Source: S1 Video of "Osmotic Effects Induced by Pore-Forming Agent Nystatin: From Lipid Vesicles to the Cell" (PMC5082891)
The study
The authors add nystatin, a polyene antifungal that forms small size-selective pores in membranes, to cultured Chinese hamster ovary (CHO) epithelial cells. They follow the cells for up to 60 min and compare them with giant lipid vesicles and with a theoretical model. Concentrations from 10 to 600 µmol/L were tested; methanol, the solvent, was the control.

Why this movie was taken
It is a close view of live CHO cells after nystatin addition, on fibronectin-coated glass at 37°C. It is a single greyscale panel with no fluorescent marker, apparently brightfield (60× objective). Several neighbouring cells are in view, some cut off by the frame edge. The clip has 19 frames; brightfield recordings were made at 1 frame per second, but the interval of this clip is not stated. The nystatin concentration and the time since addition are not given for it, and there is no printed clock or scale bar.

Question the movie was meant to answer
How do the outline, size and contents of individual cells behave over a short period during nystatin treatment?

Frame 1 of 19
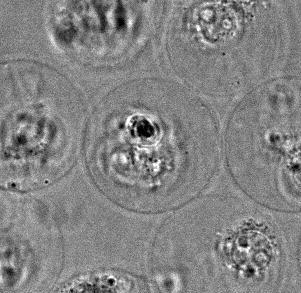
These are CHO cells, epithelial cells that normally lie spread on fibronectin, with an actin cortex bracing the plasma membrane. A healthy cell holds its volume by pump and leak: its trapped macromolecules tend to draw in ions and water, and the Na+/K+-ATPase offsets this by exporting sodium. Nystatin binds membrane sterols, cholesterol in these cells, and forms pores that pass small solutes but hold back large ones. If the leak outruns the pump, salt and water should enter, and the cell should swell until membrane tension opens larger, transient pores or tears it. The movie tests how outline and contents behave under that load.

The cells already look far along this path. The central cell has a thin, smooth, nearly circular boundary, as expected of a membrane under internal pressure, and a wide organelle-free zone separates it from the contents clustered inside. Several neighbours look similar, and two show a round nucleus with nucleoli, ringed by granules. The membrane has probably lifted off the cortex as dilute fluid filled the gap, although giant blebs seen from above could look alike. The compact, dense body in the central cell is unidentified, perhaps a vacuole packed with particles. One frame cannot show whether swelling continues.

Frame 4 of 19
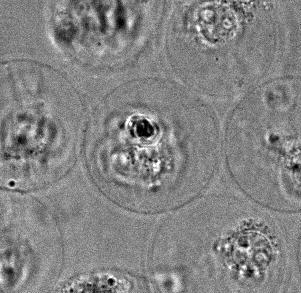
The cells hold their swollen size while small particles move inside them, so water entry is either nearly balanced or too slow to show over these few frames. The central cell's boundary stays smooth and keeps the same diameter, and its neighbours' outlines also hold, with no tear or sudden shrinkage.

In the cell to its left, a dark granule makes a small shift just inside the membrane while a smaller one fades from view, probably by drifting out of focus. Specks in the clear zone of the upper right cell also shift or vanish. Such short, undirected steps suggest Brownian motion in thin fluid, as expected if the clear zone is dilute and lacks a dense actin mesh, although specks lying above or below the cell would look similar. The dark grains in the central cell's compact body rearrange within a fixed rim, which strengthens the earlier guess of a fluid-filled vacuole holding loose particles. The larger organelle clusters barely move, so something probably still holds them together.

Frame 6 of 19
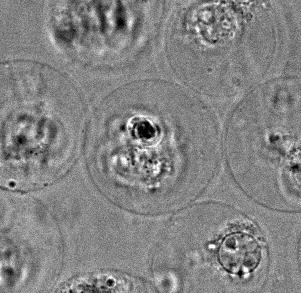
The lower right cell abruptly loses volume, while its neighbours stay swollen. Between frames 5 and 6 the visible part of its outline closes in by about a tenth in diameter, or roughly a quarter of its volume if it is near spherical. The nucleus and its attached granules shift left in the same step, and the nuclear rim turns crisp and dark. A focus change could sharpen these edges, but would not easily explain displacement in this one cell alone.

Such a fast loss suggests that stretched membrane briefly opened a large hole. Internal pressure would then drive fluid out, far faster than through nystatin's narrow pores. The outline is firm along the top and right but cannot be followed over part of the upper flank toward which the nucleus moved, where it was visible one frame earlier. That flank is a plausible site for the hole, although defocus could hide the membrane there. The blurred material beside the nucleus was already there in frame 5 and moves with it, so it is more likely part of a tethered organelle cluster than expelled contents.

The central cell and its contents shift slightly toward the shrinking cell while keeping their size, as expected of cells that had been pressed together.

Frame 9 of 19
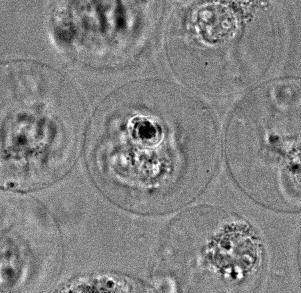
The lower right cell keeps losing volume, but more slowly than in the first drop. Over these three frames its outline draws in from the top and both sides by a further 8% in diameter, widening the gap to the central cell. The total loss since frame 5 is now roughly two fifths of its volume if it is near spherical. Falling pressure and line tension closing the hole would both slow the outflow, and these frames cannot tell them apart. The flank toward which the nucleus moved is faint and dented inward while the top and right stay smoothly curved, so the membrane there is slack, or still open, rather than under pressure. The cell shows no reswelling yet, so resealing remains a guess.

Its nucleus drifts further left, in small steps, with the granules around it. The crisp nuclear rim fades progressively while granules sharpen over and around it. The neighbours keep their sharpness, so the nucleus has probably tilted or changed height as the cell settled. Loss of contrast at the nuclear envelope is possible, but rupture is not shown.

The other cells hold their swollen size. Fresh specks come and go in the clear zones of the central and upper right cells, consistent with particles diffusing freely through thin fluid.

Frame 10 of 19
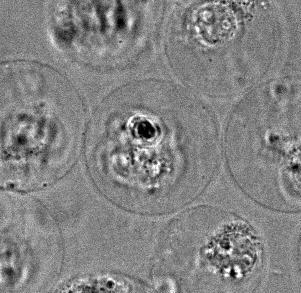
The lower right cell has nearly stopped losing volume. Its top edge stays in place and the outline draws in no further by a clear amount, so the pressure that drove the fast outflow has probably largely dissipated. An unchanged size cannot show whether the hole has resealed, and the flank toward which the nucleus moved is still hard to follow. Renewed swelling would be better evidence of closure, because nystatin's narrow pores should keep admitting salt and water into a closed cell. Its nucleus barely moves now, while granules continue to obscure the nuclear rim.

The other cells hold their swollen outlines, with no sign of a second rupture. Particles keep wandering in their clear zones: the speck in the upper right cell takes a short step, the ring-shaped particle that has stayed deeper in the same zone since the start darkens, and a speck near the left cell's lower membrane comes back into view as it has before. A particle that fades and returns near the same place is drifting through focus, not being made or lost. The grains in the central cell's compact body shift again inside its rim, which still fits a fluid-filled vacuole.

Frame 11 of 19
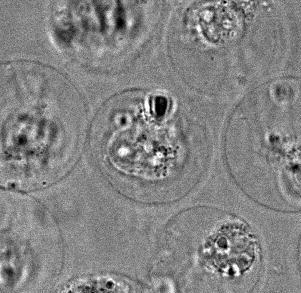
The central cell now abruptly loses volume, the second such drop in this clip. Its outline draws in on all sides between consecutive frames; diameter falls by about 12%, implying roughly 30% of its volume if it is near spherical. A gap opens to its neighbours, which keep their size. As before, a large, brief hole in taut membrane is the likeliest cause, since nystatin's narrow pores could hardly pass fluid this fast.

The dense body is thrown about a fifth of the old cell diameter, up to the margin on the upper right cell's side, and the organelle cluster shifts the same way. The cell's outline is firm elsewhere, but cannot be followed behind the body or for a short arc beside it, where it was visible one frame earlier. Contents dragged toward a break in the outline make this the probable site of the hole, although blur or a locally tilted membrane could also hide the line; no expelled material is seen. The body now shows parallel bands like those of the out-of-focus contents in the cell above it, so it has probably also changed height, and its apparent stretching need not be real. Its grains are not resolved, so this frame cannot test the vacuole idea.

The upper right cell's nucleus also shifts without clear shrinkage, perhaps nudged by the flow, and the left cell's edge eases toward the vacated space. The lower right cell shows no reswelling.

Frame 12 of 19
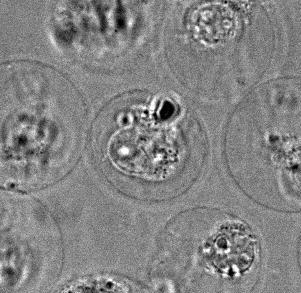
The central cell keeps losing volume, but more slowly: its outline draws in by a further 4% or so in diameter, about a tenth of the volume left, and stays round apart from the side held by the dense body. This repeats the lower right cell's fast-then-slow course, so most of the pressure was probably released in the first burst. Slow outflow through a shrinking hole would fit.

The dense body slides a short way along the margin and tilts, and its rim reaches the line of the boundary. The outline now resumes close beside it, where it was lost in frame 11, so any opening has narrowed to the stretch behind the body or been covered by it. Residual outflow, a tether, or the body partly plugging the hole could each hold it there. It has not visibly left the cell. Its parallel bands persist with sharper edges, so motion blur is unlikely to make them; they still resemble the out-of-focus bands in the cell above, and its grains are not resolved.

The upper right cell's nucleus moves back, loses its distinct rim and looks more granular without clear shrinkage of the cell, probably through rotation or a height change. A round body in the right-hand cell fades, perhaps out of focus. Neither cell shows a rupture.

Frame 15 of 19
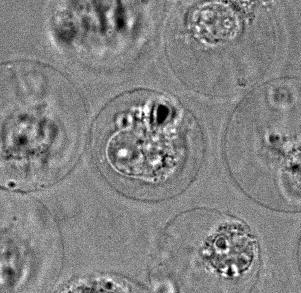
The central cell has almost stopped losing volume: its round outline holds nearly the same diameter, with at most a slight further inward creep on the right. Most of the pressure behind the outflow has therefore probably gone. Its contents now partly reverse their earlier displacement. The dense body backs inward from the margin near the upper right cell in small, shrinking steps, and the nucleus also eases away from that margin. Fading drag would let stretched tethers recoil, which supports outflow through a hole on that side, although passive settling could look similar.

The boundary that was lost beside the body at frame 11 can now be followed past it as a nearly continuous line. This is the best sign in the clip so far that the membrane has resealed there, although the body moving off the line, or a change in focus, could also reveal it, and a small opening would escape notice.

Neither deflated cell reswells, so closure is unproven. Other neighbours stay swollen without rupture. In the right-hand cell, the round body that had faded returns, so it had probably left focus rather than broken down.

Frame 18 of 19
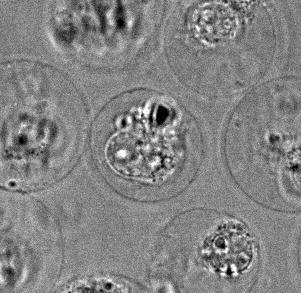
The central cell has stopped losing volume and settles into a smaller, stable sphere: its outline keeps the same diameter throughout, so the pressure behind the burst is probably spent. The boundary beside the dense body, missing at frame 11, stays firm through these frames, which favours a resealed membrane on that side. Its contents are still relaxing. The dense body edges very slightly further from the margin, with its shape and parallel bands unchanged, while the nucleus creeps the same way, away from the former pull. Elastic recoil of a stretched, tethered cluster would fit, although slow settling could look similar.

Neither deflated cell reswells, so full closure remains unproven; renewed swelling through nystatin's narrow pores may simply be too slow for this clip. The other neighbours stay swollen and intact. In the right-hand cell, the round body fades again while small specks appear in the clear zone, and the ring-shaped particle in the upper right cell dims, all consistent with particles drifting through focus in thin fluid.

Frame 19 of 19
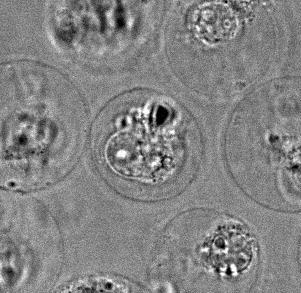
The two burst cells end the clip smaller, with neither shrinking further nor visibly reswelling. The central outline keeps its diameter, the lower right cell's upper edge stays put, and the other neighbours remain swollen. The pressure behind each burst therefore appears spent. The central cell's boundary is continuous, including the stretch that was missing at frame 11, so resealing is likely there; the lower right cell's outline is smooth along the top and right but still faint on the flank its nucleus moved toward, so its state is less certain. A stable size alone cannot tell a resealed membrane from one still leaking.

In the central cell, the nucleus and organelle cluster do not visibly move between the last two frames and only the dense body still creeps slightly, so any recoil is nearly over. The upper right cell's nucleus keeps the ring-like nucleolus it has had from the start, which argues against damage; its softened rim more likely reflects rotation or focus.

Overall, separate abrupt losses while neighbours hold their size favour cell-by-cell mechanical failure over uniform draining through nystatin pores. Repeated swelling and bursting in one cell is not shown here.

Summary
Nystatin pores should pass small solutes but retain large ones, so salt and water enter the trapped cell contents and the cell swells. The CHO cells begin the clip already round and taut, with wide clear zones where the membrane has probably lifted off its cortex. The interval is unstated, so times are frame numbers.

From frames 1 to 5 the cells hold their size while specks wander in the clear zones. By frame 6 the lower right cell abruptly shrinks, by about a tenth in diameter; it slows through frame 9 and nearly stops by frame 10. At frame 11 the central cell loses about 12% of its diameter in one step, its dense body and nucleus shifting toward one margin. It shrinks slightly more through frame 13, then stays stable to frame 19 while its contents partly move back. Its final diameter is about a sixth smaller, a loss of roughly two fifths of its volume if spherical.

Large, brief membrane holes probably released the fluid. Each outline is lost for one frame over a stretch on the side toward which the contents moved, which may mark the hole; the central outline is continuous there again by about frame 15. Other neighbours stay swollen.

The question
The movie answers this partly. Size changes abruptly in two separate cells: the lower right cell between frames 5 and 6, and the central cell between frames 10 and 11. Each loses volume fast, then slowly. The central outline, apart from its brief gap, stays round and smooth; the lower right outline is faint and dented on one flank just after its burst. Contents move with the drop, then partly relax in the central cell (frames 12 to 19), and most appear retained. Neighbours with steady outlines make a general focus shift unlikely. In the companion clip of a fast rupture, the collapsed cell's outline stays ragged and broken; here the central cell ends as a smaller closed-looking sphere. Similar slow ruptures that leave a smaller round cell were reported in CHO cells swollen by very dilute media (PMC7750460).

The clip does not show the initial swelling, fluid leaving through a hole, proof of resealing or a second swelling and burst. Without a control here, a concentration or an interval, it cannot prove that nystatin caused the bursts or give their rates.

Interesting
First, the central outline stays smooth although a sphere this much smaller needs about 30% less surface. Isolated lipid membranes rupture at area strains of only 2–4%, but vesicles made from plasma membrane keep spare area in internal nanotubes that tension draws out (PMC8564416). The burst cell may fold or retract membrane in this way, or shed it. I am fairly sure of the shrinkage, unsure of the cause, and the cell may have changed height. Confocal volumes with a membrane dye would test this.

Second, the dense body travels to the margin where the central outline is briefly lost, and the line returns as the body backs off. It may have been sucked toward the hole and partly plugged it, helping closure. This is a guess from two or three frames, and its out-of-focus banding means its height is unknown. Faster imaging with a membrane dye and a dye in the medium would show whether leakage stops when the body arrives.

Third, the central cell's contents shift together and partly return, suggesting a surviving elastic tether. My confidence is moderate. Labelled actin, microtubules and vimentin, each disrupted in turn, should identify it.

